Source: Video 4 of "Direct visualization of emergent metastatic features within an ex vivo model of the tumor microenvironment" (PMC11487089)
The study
The authors built a culture chamber, the 3MIC, open to fresh medium on one side only. A layer of "consumer" cells on its roof uses up oxygen and nutrients, so tumor spheroids embedded in extracellular matrix below are well-nurtured near the opening and ischemic far from it. They film the spheroids live under these different conditions.

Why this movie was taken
Tightly packed cells are hard to follow one by one, so spheroids were made from two mixed populations of Lung KP cells (mouse lung adenocarcinoma, KRAS G12D, TP53 loss). The sparser cells carry nuclear H2B-YFP (green); the others carry the membrane marker mCherry-CAAX (magenta). The caption gives a 1:4 mix. Left panel, labelled "Normoxia": spheroid in a well-nurtured region. Right panel, labelled "Ischemia": spheroid in an ischemic region. Yellow circles and lines appear to be the detected H2B-YFP cells and their tracks. The printed clock runs from 00:00 to 64:00, read as hours:minutes, about 15 min per frame. No scale bar is visible.

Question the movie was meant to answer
How do individual cells move in spheroids from the two regions, and does spheroid shape change over time?

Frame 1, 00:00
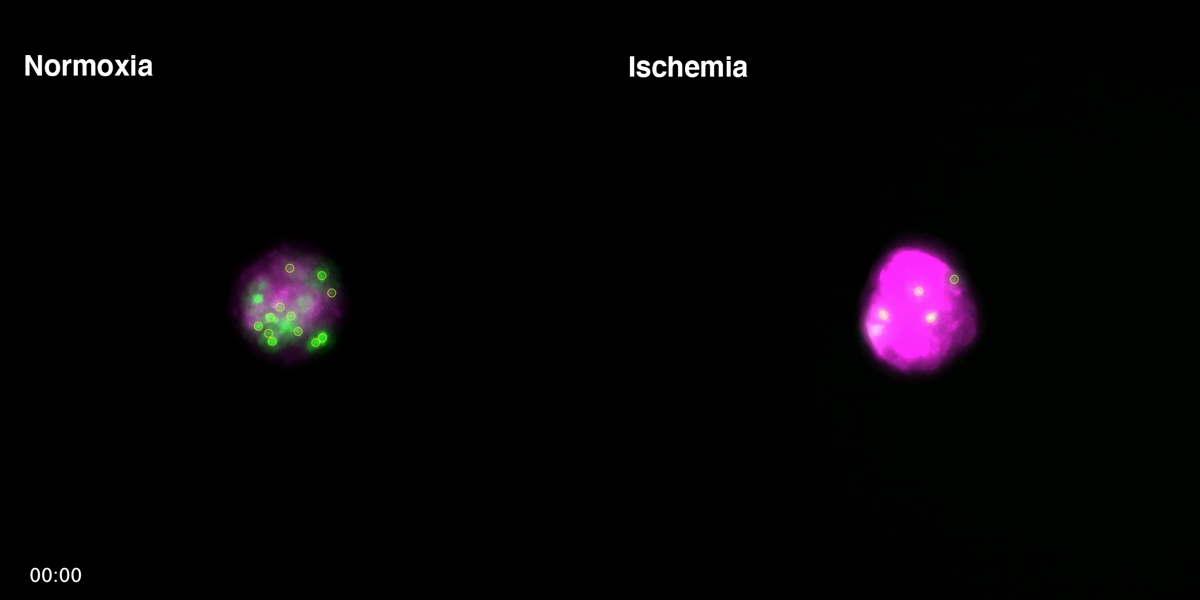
Each spheroid is a compact clump of Lung KP tumor cells, held together by cell-cell adhesion and enclosed in extracellular matrix that the cells can grip, push against or invade. Oncogenic KRAS and loss of p53 favor proliferation and survival, but growth and movement still depend on local oxygen, nutrients and metabolic waste, which the consumer cells set according to distance from the opening. H2B-YFP marks the chromatin of the sparser cells, so each nucleus reports one cell's path through the pack, while mCherry-CAAX on the membranes of the others outlines the mass. The experiment asks whether ischemia changes how cells move and whether the spheroid stays cohesive.

At the start both spheroids are cohesive, with no labelled cells visible in the surrounding matrix. The well-nurtured one is nearly round, with twelve detected nuclei scattered through it and others visible but not circled. The ischemic one is slightly larger and ovoid, with a dimmer lobe on one flank and only four detected nuclei. That scarcity probably reflects chance mixing, or nuclei masked by the saturated mCherry, which also rules out comparing membrane marker levels between the two. No tracks exist yet, so motility is unknown, and the ovoid outline may predate any response to ischemia.

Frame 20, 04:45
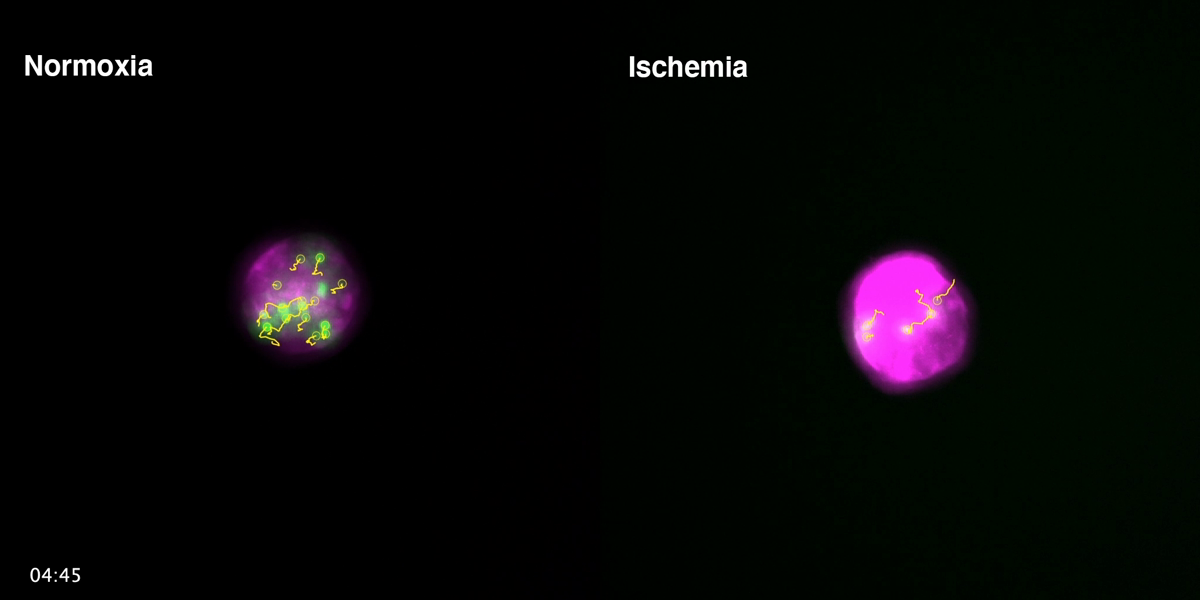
Tumor cells in both spheroids are rearranging inside a mass that stays cohesive, probably by trading adhesions with their neighbors while actomyosin pushes and pulls them past one another. In the well-nurtured spheroid, H2B-YFP nuclei near one edge shift outward as the outline widens by about a sixth in diameter, while several deeper ones trace longer, bent paths in differing directions. Whole-spheroid drift alone cannot explain that mix. Division could hardly add so much in under five hours, so brightening mCherry or a focus change probably exaggerates the widening.

The ischemic spheroid widens by about a tenth, drifts as a unit and becomes somewhat rounder. The nuclei on its brighter flank largely follow that drift, but two central nuclei pass each other, one moving against it mostly after 03:15, so these cells have changed neighbors. The nucleus at the rim moves inward in projection, possibly along the surface. A fifth nucleus, already faintly visible at the start, is now tracked, supporting incomplete detection as one reason for the low count.

No labelled cells enter the matrix, and five tracks are too few to show that ischemia has changed motility.

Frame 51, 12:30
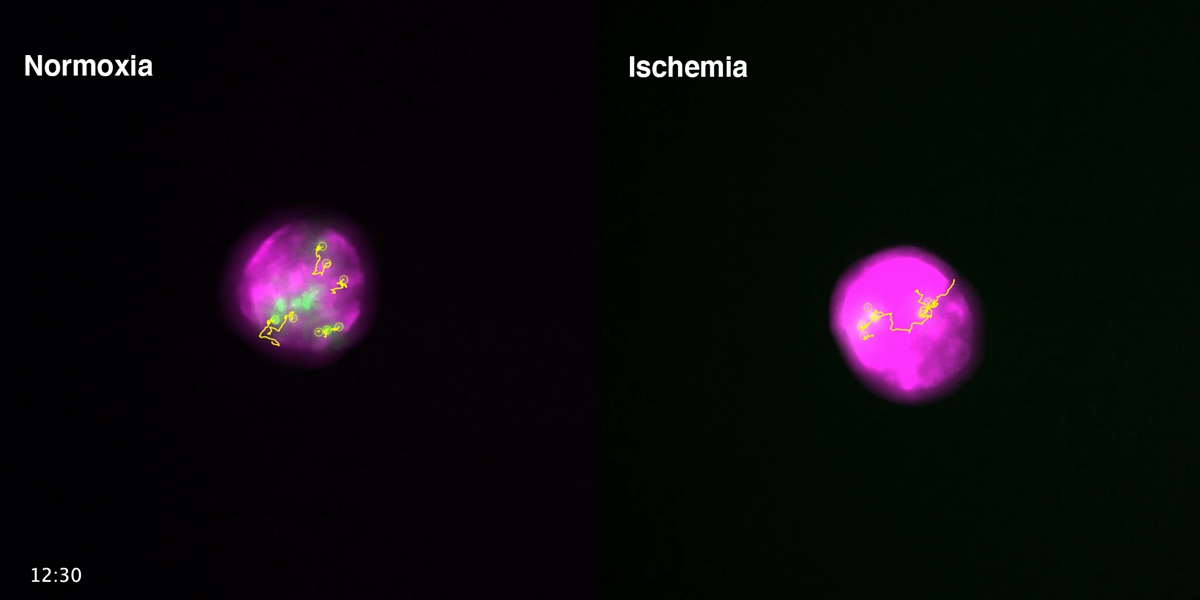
Tumor cells in both spheroids keep rearranging as the masses expand, and adhesion still holds them together. In the ischemic spheroid, one central cell crosses to the opposite flank and ends beside the nuclei there, in steps that slow after about 10:00. The spheroid's drift has largely ceased and its expansion is smaller than this path, so the cell has moved past its neighbors. The nuclei it left behind stay clustered, and the former rim nucleus lies further inward, so motility varies from cell to cell.

In the well-nurtured spheroid, the remaining tracked cells take short paths, and those near the edge move slightly outward with the growing mass. Many tracks ended by 06:00, but the H2B-YFP nuclei persist in a central band, so tracking was lost, not the cells. Nuclei near one edge separate late, although several were already there, so this need not be division.

The outline widens by about 20% in diameter in the well-nurtured spheroid and 10% in the ischemic one. Nothing here reports division, and in the study's companion cell-cycle movie few cells in either region carry the S/G2/M reporter during the first 20 hours. Proliferation may therefore explain only part of this, with looser packing and brighter mCherry halos adding to it. No labelled cells invade the matrix.

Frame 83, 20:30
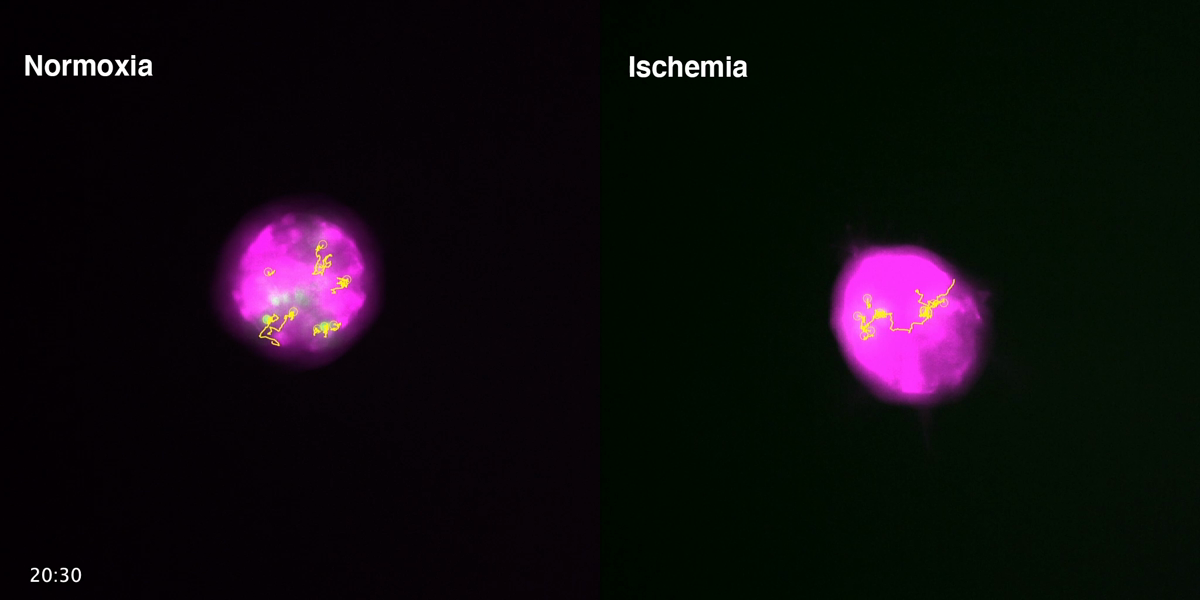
Tumor cells in the ischemic spheroid have begun reaching into the matrix. Faint mCherry-CAAX extensions appear on one side by about 16:30, then on two others by 17:45, and by 20:30 one is a long, thin strand while a shoulder of the mass is drawn to a point. The cells are probably gripping matrix fibers with actin-driven protrusions while keeping contact with the body, which widens by only about 6%. Whether these are protrusions or whole elongated cells is unclear, because mCherry cells carry no nuclear marker. Low oxygen, scarce nutrients or acid could each promote this, and the movie cannot separate them.

The tracked nuclei are not leading it: they make short local moves in two flank clusters, and the long crossing has not resumed.

The well-nurtured spheroid stays smooth and round and widens by about 9%, so the two expand comparably and the strands, not overall size, set the ischemic one apart. Its tracked nuclei mostly jitter in place, suggesting confinement by neighbors. Its brighter mCherry increasingly masks the central H2B-YFP nuclei, so their fading need not mean cell loss.

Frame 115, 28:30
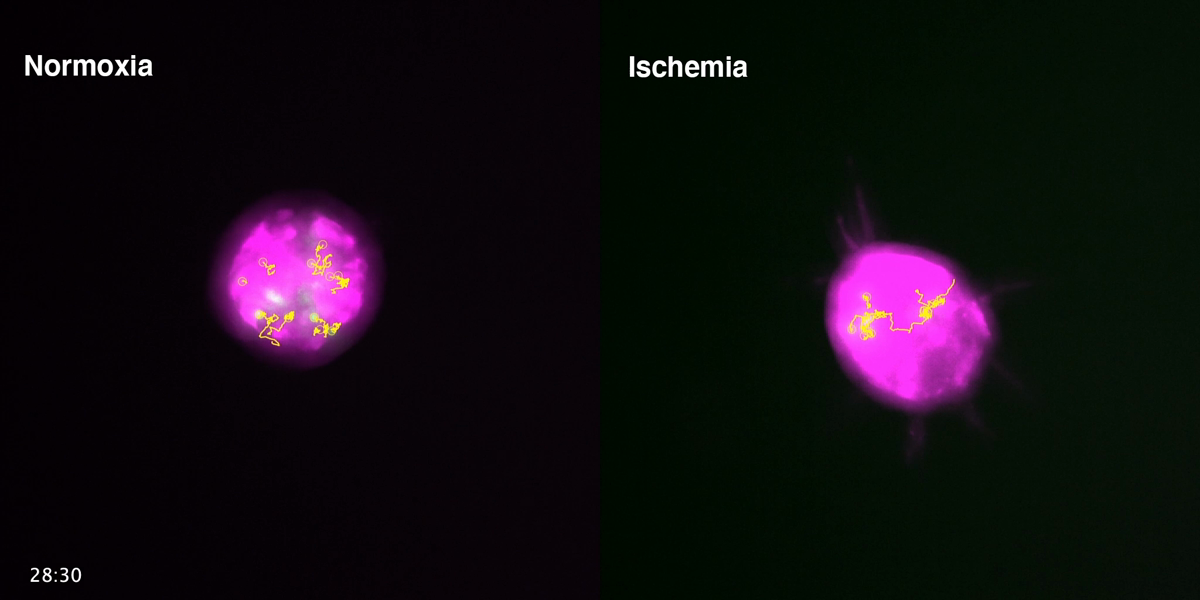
Tumor cells in the ischemic spheroid are now invading the matrix on several sides while staying attached to the main body. Paired mCherry-CAAX strands rise from one shoulder by 23:15 and keep changing shape, the longest reaching about half a spheroid diameter by 28:30. Others lengthen beside the dimmer lobe and appear along the lower edge by about 25:45. The early lower strand barely lengthens but thickens, perhaps because a cell body or neighboring cells follow the first protrusion. Extension on so many sides argues against a single weak spot in the mass. The strands may pull on the matrix and one another, but matrix deformation is not visible.

The body enlarges slightly, mainly toward the dim lobe. Tracked nuclei stay in their two clusters, apart from a short outward move by one flank nucleus, so invasion does not require visible mixing among these few cells.

The well-nurtured spheroid remains smooth, with mostly local nuclear jitter. Central H2B-YFP nuclei stay visible, supporting masking rather than loss.

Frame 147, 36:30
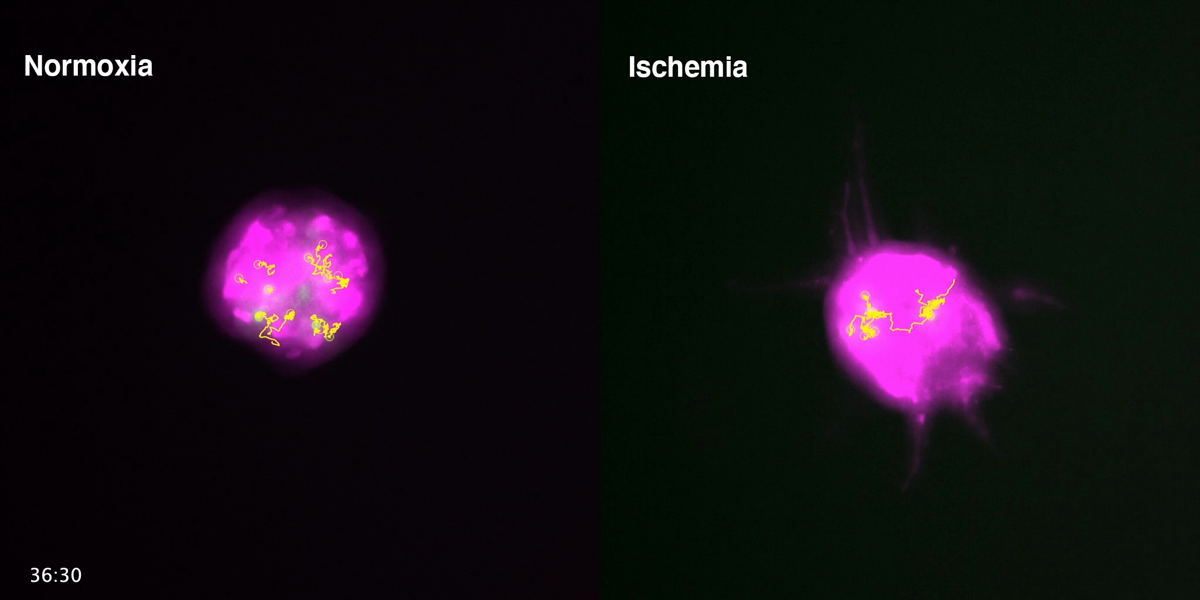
Tumor cells in the ischemic spheroid are invading further, and one may be leaving it. Beside the brighter shoulder of the dim lobe, an mCherry-CAAX strand gains a swelling by about 32:30. By 36:30 this is a spindle with a thin process pointing outward and a dark gap behind it. It is probably an elongated cell moving through the matrix, but a tether too faint or out of focus could still join it to the mass.

The paired strands lengthen to roughly three quarters of a spheroid diameter, and a strand on the opposite flank also extends. The lower strand thins and lengthens after about 31:15, so its earlier thickening did not last. The dim lobe bulges outward and its edge becomes ragged with short spikes, suggesting local loosening of cell-cell adhesion while the rest stays compact. Tracked nuclei barely move, so invasion is still led by cells outside the tracked set.

The well-nurtured spheroid enlarges only slightly and sends out no strands, and its nuclei still mostly jitter locally.

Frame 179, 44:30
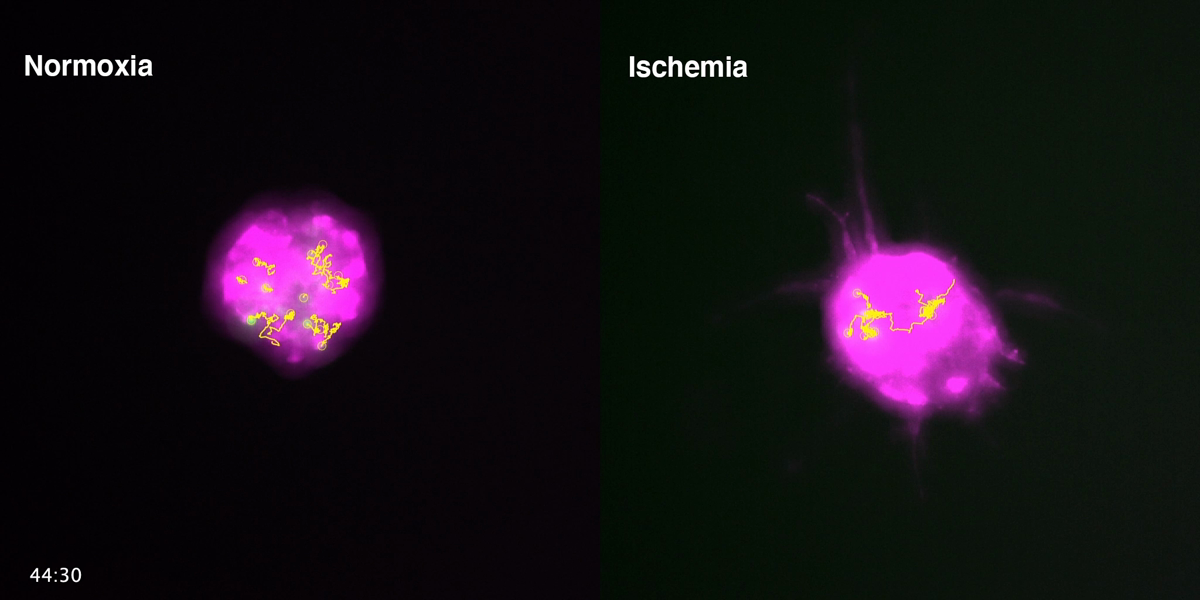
Tumor cells in the ischemic spheroid are now remodeling their invasive strands as much as extending them. The shorter of the paired mCherry-CAAX strands shrinks back to a stub by about 39:15, then regrows and by 41:15 has forked, its outer branch leaning away from its partner by 44:30. The strand beneath the dim lobe lengthens until about 40:30 and then withdraws. The lower strand splits at its tip by 42:30, then loses its thick base and becomes a thread that still reaches nearly as far, while the longest strand persists. Such turnover suggests cells probing the matrix, keeping protrusions that grip and retracting others, though some fading could be movement out of focus. Long protrusions from other cancer spheroids in collagen likewise branch, retract and are replaced [PMC10605924].

The dim lobe grows new bright-tipped spikes from 39:15, and bright, cell-sized patches gather within it, probably rounded or regrouping cells. The spindle barely advances, and faint signal now links it to the body, so my suggestion that a cell was leaving is weaker. Tracked nuclei remain local.

The well-nurtured spheroid stays cohesive without strands, although its lower edge bulges slightly. The newly circled central nucleus was already visible, so it is not a division.

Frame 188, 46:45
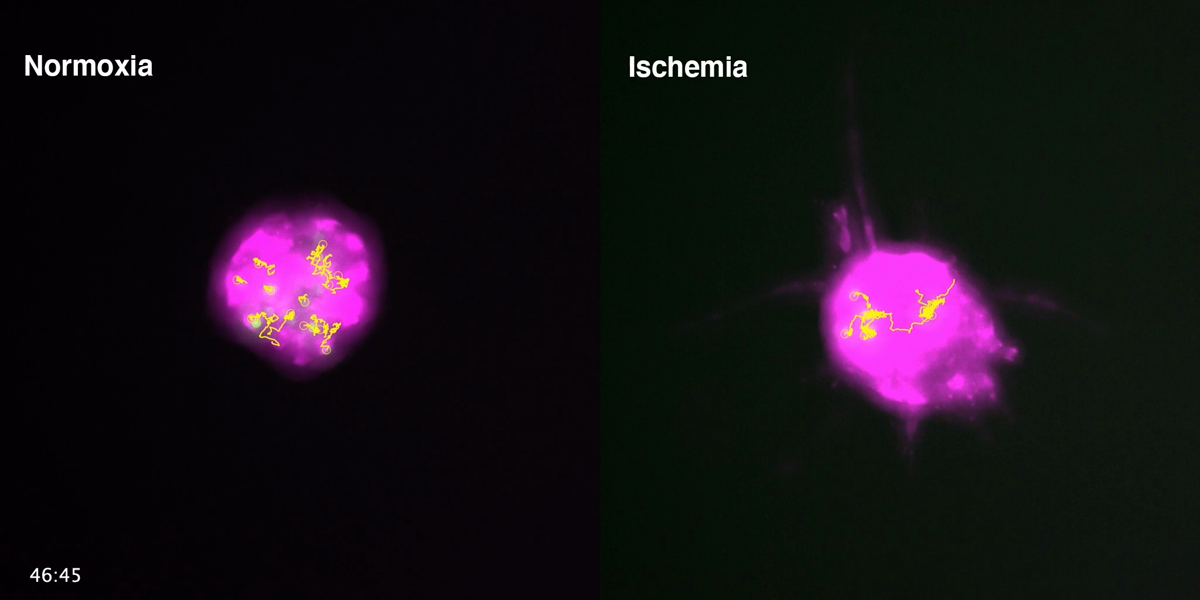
Tumor cells in the ischemic spheroid are pulling back some of their invasive processes while keeping others. The outer branch of the fork straightens into a slender mCherry-CAAX process with a swelling at its base by about 45:15. Its tip then retracts from about 46:00, leaving a short, thick, blunt remnant beside the longest strand by 46:45. Because the swelling stays slightly out from the body while the tip comes back, a cell is probably losing its front grip and contracting, rather than the whole process being drawn into the spheroid. The lower strand also shortens to a broader spike, whereas the longest strand and the two lateral ones persist, suggesting firmer anchorage. In the dim lobe, the compact bright patch breaks into smaller ones, so its cells are still rearranging.

The well-nurtured spheroid stays cohesive without strands. Its nuclei shift together with the mass late in the interval, so this is drift rather than cell migration. Tracked nuclei in the ischemic spheroid remain local.

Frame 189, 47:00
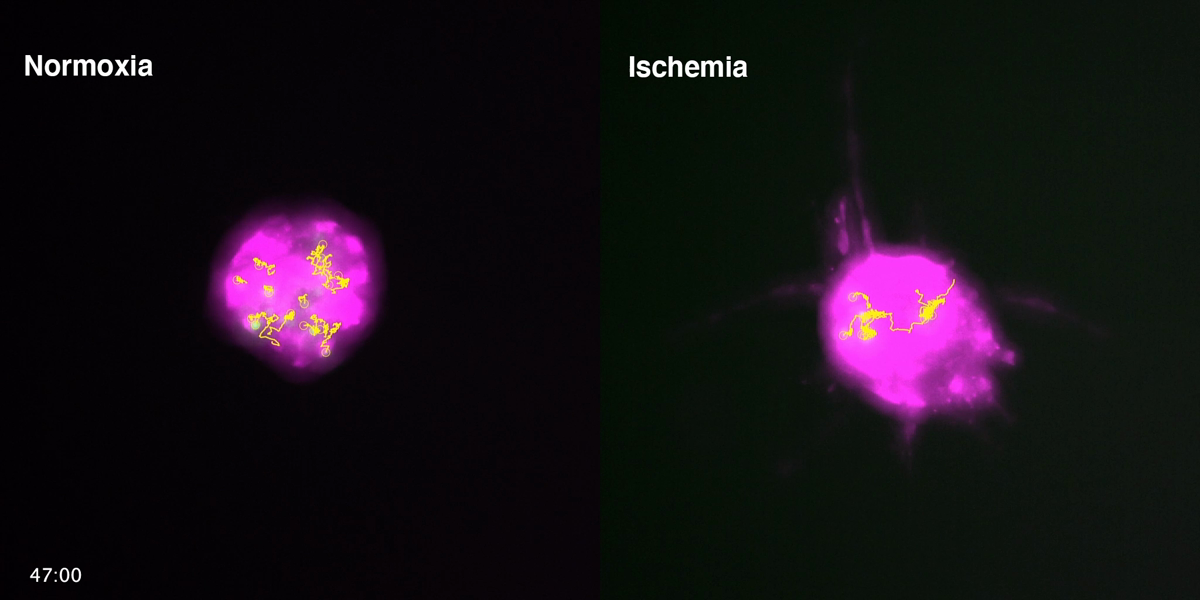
An invading cell in the ischemic spheroid is reshaping its front rather than continuing to withdraw. At 46:45 its mCherry-CAAX process ended in two stubby prongs. By 47:00 the inner prong has become a slender tip reaching slightly further into the matrix, while the outer one is reduced to a small side knob. The swelling at the base, probably the cell body, stays in place, so the front is changing shape without the cell advancing. Competing actin-driven protrusions could explain this, with one gaining grip as the other is pulled in, though a single 15-minute step cannot show whether the new tip will last. This tempers the previous note: the cell probably lost its front grip only in part or briefly.

The longest strand, the lateral strands and the lower spike persist. Bright patches in the dim lobe and the tracked nuclei barely change. The well-nurtured spheroid remains cohesive and strandless, with no clear nuclear migration.

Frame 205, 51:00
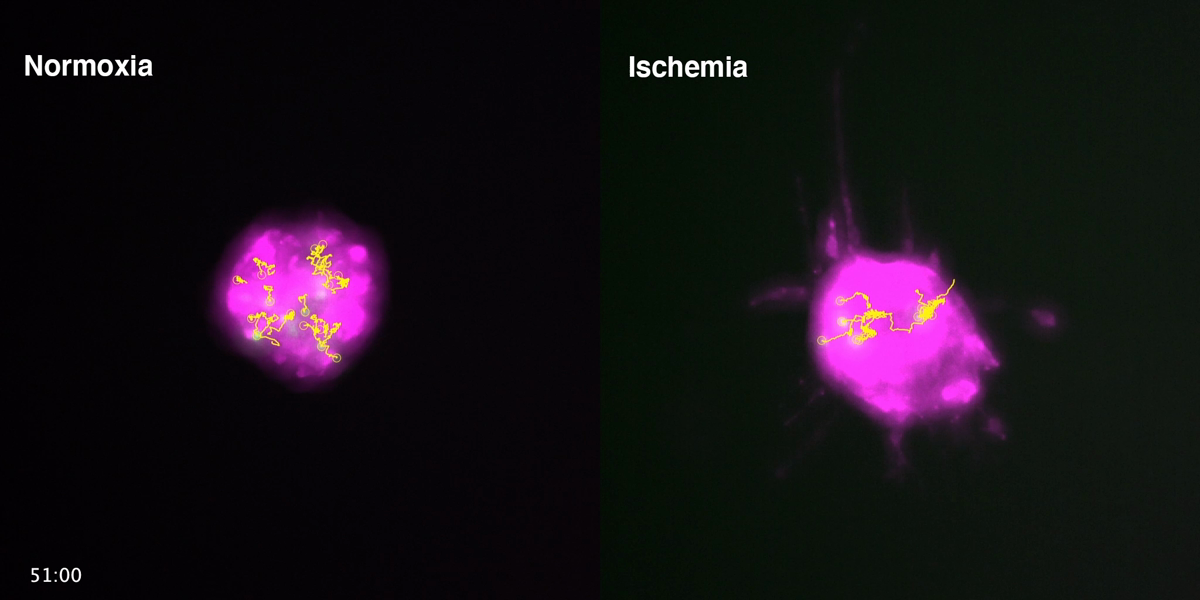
Tumor cells in the ischemic spheroid are now probably moving their bodies out along the strands, and at least one appears detached. On the strand beside the bright shoulder of the dim lobe, an mCherry-CAAX swelling stands out by 47:45. By 51:00 it is a compact body well clear of the mass, its outer process shortened and its link inward faded. It hardly advances after 47:45, so contraction, loss of the rear link and drift of the spheroid away from it widen the gap. This revives the idea of a cell leaving, though a faint tether could remain. Below the dim lobe, a process lengthens until about 49:45, its swelling moves outward, and its tip then withdraws, as if a cell body followed its front.

The slender fork tip lengthens until 49:00, holds until 49:30, then collapses into a bulb within one 15-minute step, as expected if a tensed process suddenly loses its grip. A fainter, separate strand lies just outside this cell, and new spikes grow from the flank below the tracked nuclei. One flank nucleus reaches the rim, moving further than the drift.

The well-nurtured spheroid stays strandless and cohesive. One peripheral nucleus slides a little along the edge as the mass drifts, without moving further out.

